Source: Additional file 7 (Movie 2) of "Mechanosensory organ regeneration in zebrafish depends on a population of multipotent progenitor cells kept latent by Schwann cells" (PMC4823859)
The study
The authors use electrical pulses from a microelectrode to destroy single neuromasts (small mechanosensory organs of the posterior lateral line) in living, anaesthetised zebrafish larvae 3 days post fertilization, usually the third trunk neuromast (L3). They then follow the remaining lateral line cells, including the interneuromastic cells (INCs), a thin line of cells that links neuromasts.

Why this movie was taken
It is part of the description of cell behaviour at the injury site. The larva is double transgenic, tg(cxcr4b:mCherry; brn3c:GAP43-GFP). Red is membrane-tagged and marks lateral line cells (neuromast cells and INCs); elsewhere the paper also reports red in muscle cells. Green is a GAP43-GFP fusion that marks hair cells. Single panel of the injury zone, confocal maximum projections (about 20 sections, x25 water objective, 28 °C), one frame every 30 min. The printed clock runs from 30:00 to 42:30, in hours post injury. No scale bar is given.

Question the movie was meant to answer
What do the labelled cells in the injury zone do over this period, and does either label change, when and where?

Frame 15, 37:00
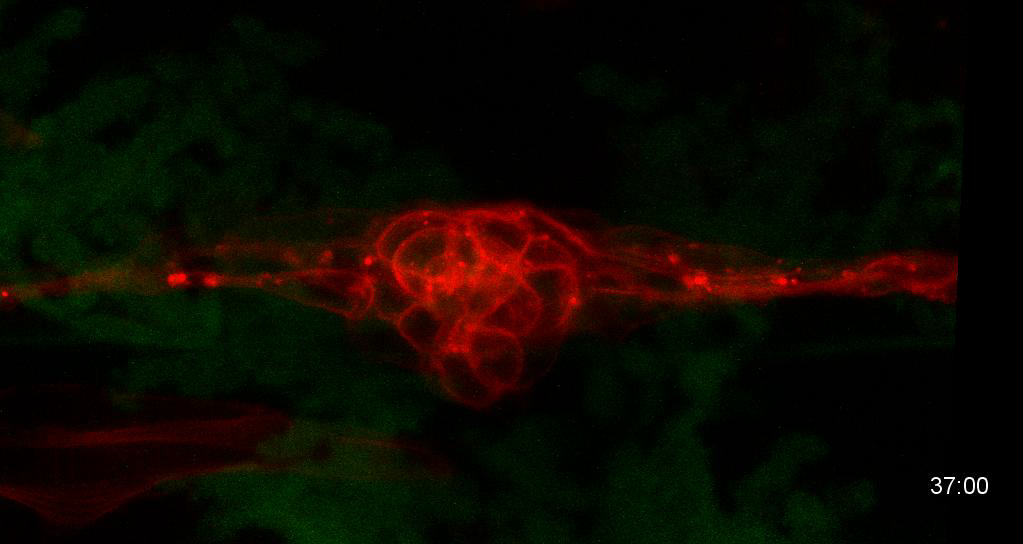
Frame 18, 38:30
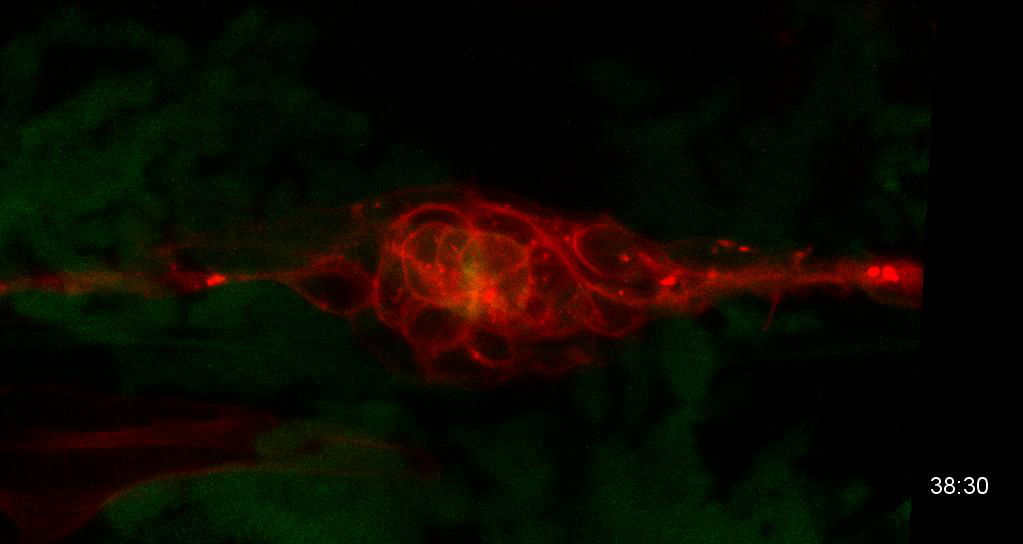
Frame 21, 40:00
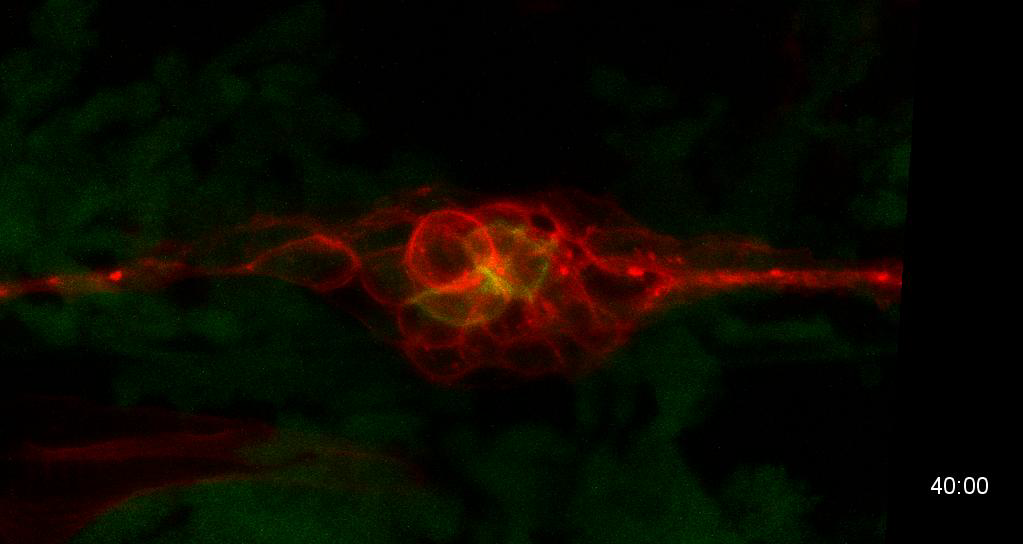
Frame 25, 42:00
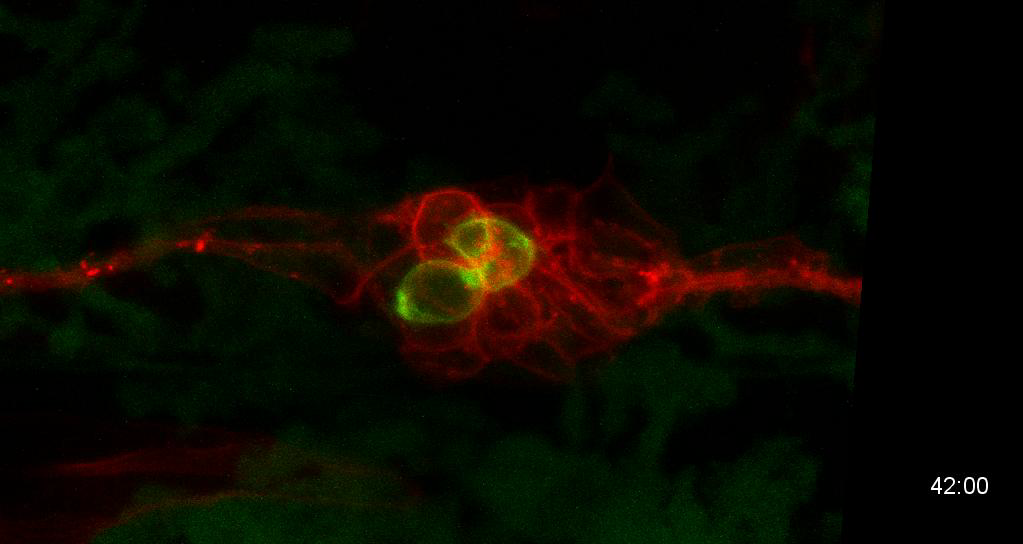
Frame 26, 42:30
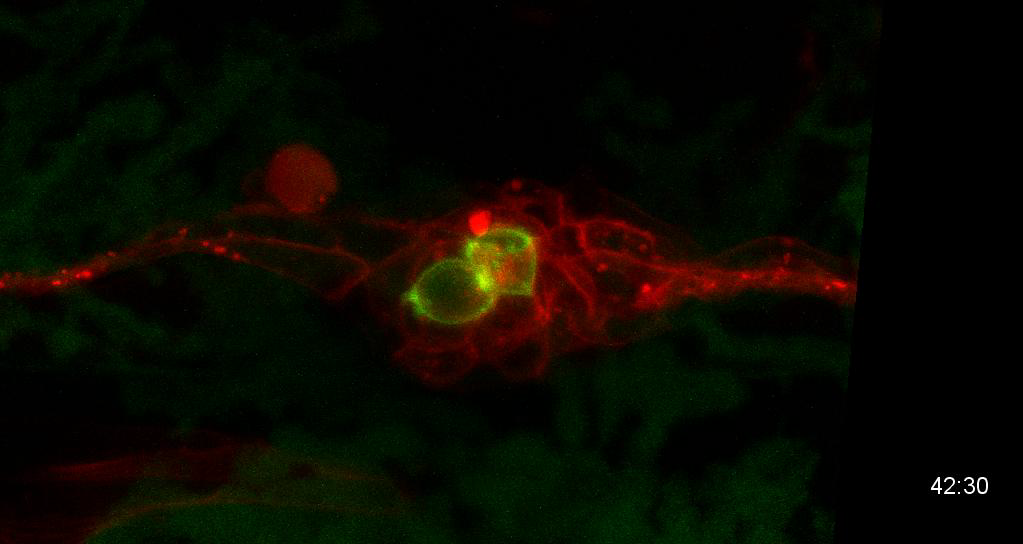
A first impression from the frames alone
A cell stays rounded for about 2.5 h beside the new hair cells, then vanishes as a condensed body and an external ball appear. Seen: the sphere has a bright rim and nearly constant outline from 39:30 to 42:00. By 42:30 it is gone, a small very bright mCherry body lies near its place, and an evenly filled mCherry ball lies outside the organ. Inference: a rounded cell that does not divide and is then lost suggests arrested mitosis, extrusion or death during the final shaping of the organ. The interior fill of the ball differs from the sphere's rim label, so the two may not be the same cell. Phototoxicity after long imaging is a plain alternative.

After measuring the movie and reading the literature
One round cell vanishes beside new hair cells
In one regrowing zebrafish sense organ, one round cell outline sits beside the first new hair cells for about two and a half hours and is gone in the last frame, when a small bright fragment and a separate filled red ball appear; loss of that single cell by death or shedding is the likeliest reading but was not tested.

First, the limits: one disappearance, in one larva, in one final frame, without death, nuclear or leukocyte marker and without z-stacks. The causal part of the finding could not be tested.

What is seen holds up. Beside the first green hair cells lies a red, non-green outline with a bright round rim. A ring detector finds it at constant radius (34-37 px) in six of six frames from 39:30 to 42:00, each time as the best ring in the organ, and not at 42:30, where the score drops to 10.1. Single-frame scores of this size also occur elsewhere and earlier, so the persistence, not the brightness, is the notable part. The outline narrows at 42:00 and is partly overlain by hair-cell membrane. At 42:30 a saturated body about 17 px wide lies near the lost cell, and an evenly filled ball about 66 px wide lies outside the organ, where red was near zero a frame earlier. Strand and hair-cell sharpness hardly change across that step, though mean organ red falls from 54.0 to 47.7.

The best reading, at about 55%, is that this one cell died or was shed and left a condensed remnant. Division or movement out of the slices in the 30 min gap remains possible. Arrested mitosis has no support beyond shape; another cell that stayed round for roughly 1.5-2 h seems, by eye, to become two. The ball matches the sphere in width and has a bleb-like lobe, but its label fills it, it lies about 150 px away, and it holds more red than the sphere site lost. It may be a phagocyte; Movie 1 contains filled red non-green bodies near the injury. Light damage after 12 h of imaging is a plain cause with no control.

The two other movies cannot test repetition: one ends before an organ forms and the other is green only at low magnification.

The source paper uses the movie to show hair-cell differentiation. Fig. 2i shows the sphere unremarked, and its panels match movie frames only up to 41:30, so the loss is not in the figure. The nearest opened paper shows neuromast hair cells swelling and bursting in V-ATPase mutants; rapid macrophage clearance of neuromast debris is also known. What remains is one undiagnosed cell loss in a regenerating organ: an ordinary kind of event, worth a look only with stacks, later frames and unimaged controls.

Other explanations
1. Reshaping, division, or movement out of the imaged slices between 42:00 and 42:30, with unrelated debris: about 25%. For: only one later frame; a faint line crosses the ring in frame 22. Against: no daughter pair seen; new saturated body.
2. Ring is overlap of several membranes rather than one cell: about 10%. For: free-radius fits jump to inner rings in frames 21 and 25. Against: closed rim of constant radius in 6 frames.
3. Arrested mitosis before loss: about 10%. For: round, bright rim for 2.5 h. Against: no chromatin label; a round cell in frames 11-14 appears, by eye, to become two in frame 15, so 1.5-2 h of rounding may be ordinary here.
4. Phototoxicity as cause of the death, if it died: at least 40%; untested.
5. Ball is a leukocyte or phagocyte: plausible. For: appears within 30 min outside the organ, filled label, more red than the sphere lost; Movie 1 has filled red non-green bodies. Against: smooth, sharp sphere of the same width as the lost cell with a bleb-like lobe. No marker decides.
Rivals 3-5 can be true together with the loss of a cell.

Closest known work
Nearest opened: PMC8319552 (passages): live imaging of neuromast hair cells swelling and bursting in V-ATPase mutants; no dying cells in wild-type siblings imaged alike. Same: rounding or swelling, then loss, in a neuromast. Differs: mutant, labelled hair cells, no regeneration. What is left as new: only a single undiagnosed loss of a GFP-negative cell in an INC-derived organ.
PMC7820375 (passages): macrophages enter neuromasts within 10-20 min of neomycin and take up debris. Differs: drug injury.
PMC9285731 (passages): macrophages with engulfed label around ablated neuromasts and INCs. Differs: no loss from the new organ in the passages seen.
PMC7806267 (passages): normal course, a precursor divides into two rearranging hair cells over about 8 h.
PMC5903862 (keyword search in text): lineage tracing of regeneration; no hit for death or extrusion outside the references.
PMC6224566 (not opened; abstract opening): extrusion of Src-transformed cells in zebrafish; mechanism analogue only.

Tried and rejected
Field-wide focus shift or duplicated frame: rejected; a local focus loss is not excluded. Signal balance between sphere, small body and ball: does not close (ball +263k against -164k) and is not decisive in saturated projections. Free-radius ring fit jumped between rings, replaced by a fixed range. Strand registration gave unstable shifts, not used. Search for an earlier filled round body in the main movie: largest other hit 27 px; this fits arrival or formation within 30 min and does not separate them.

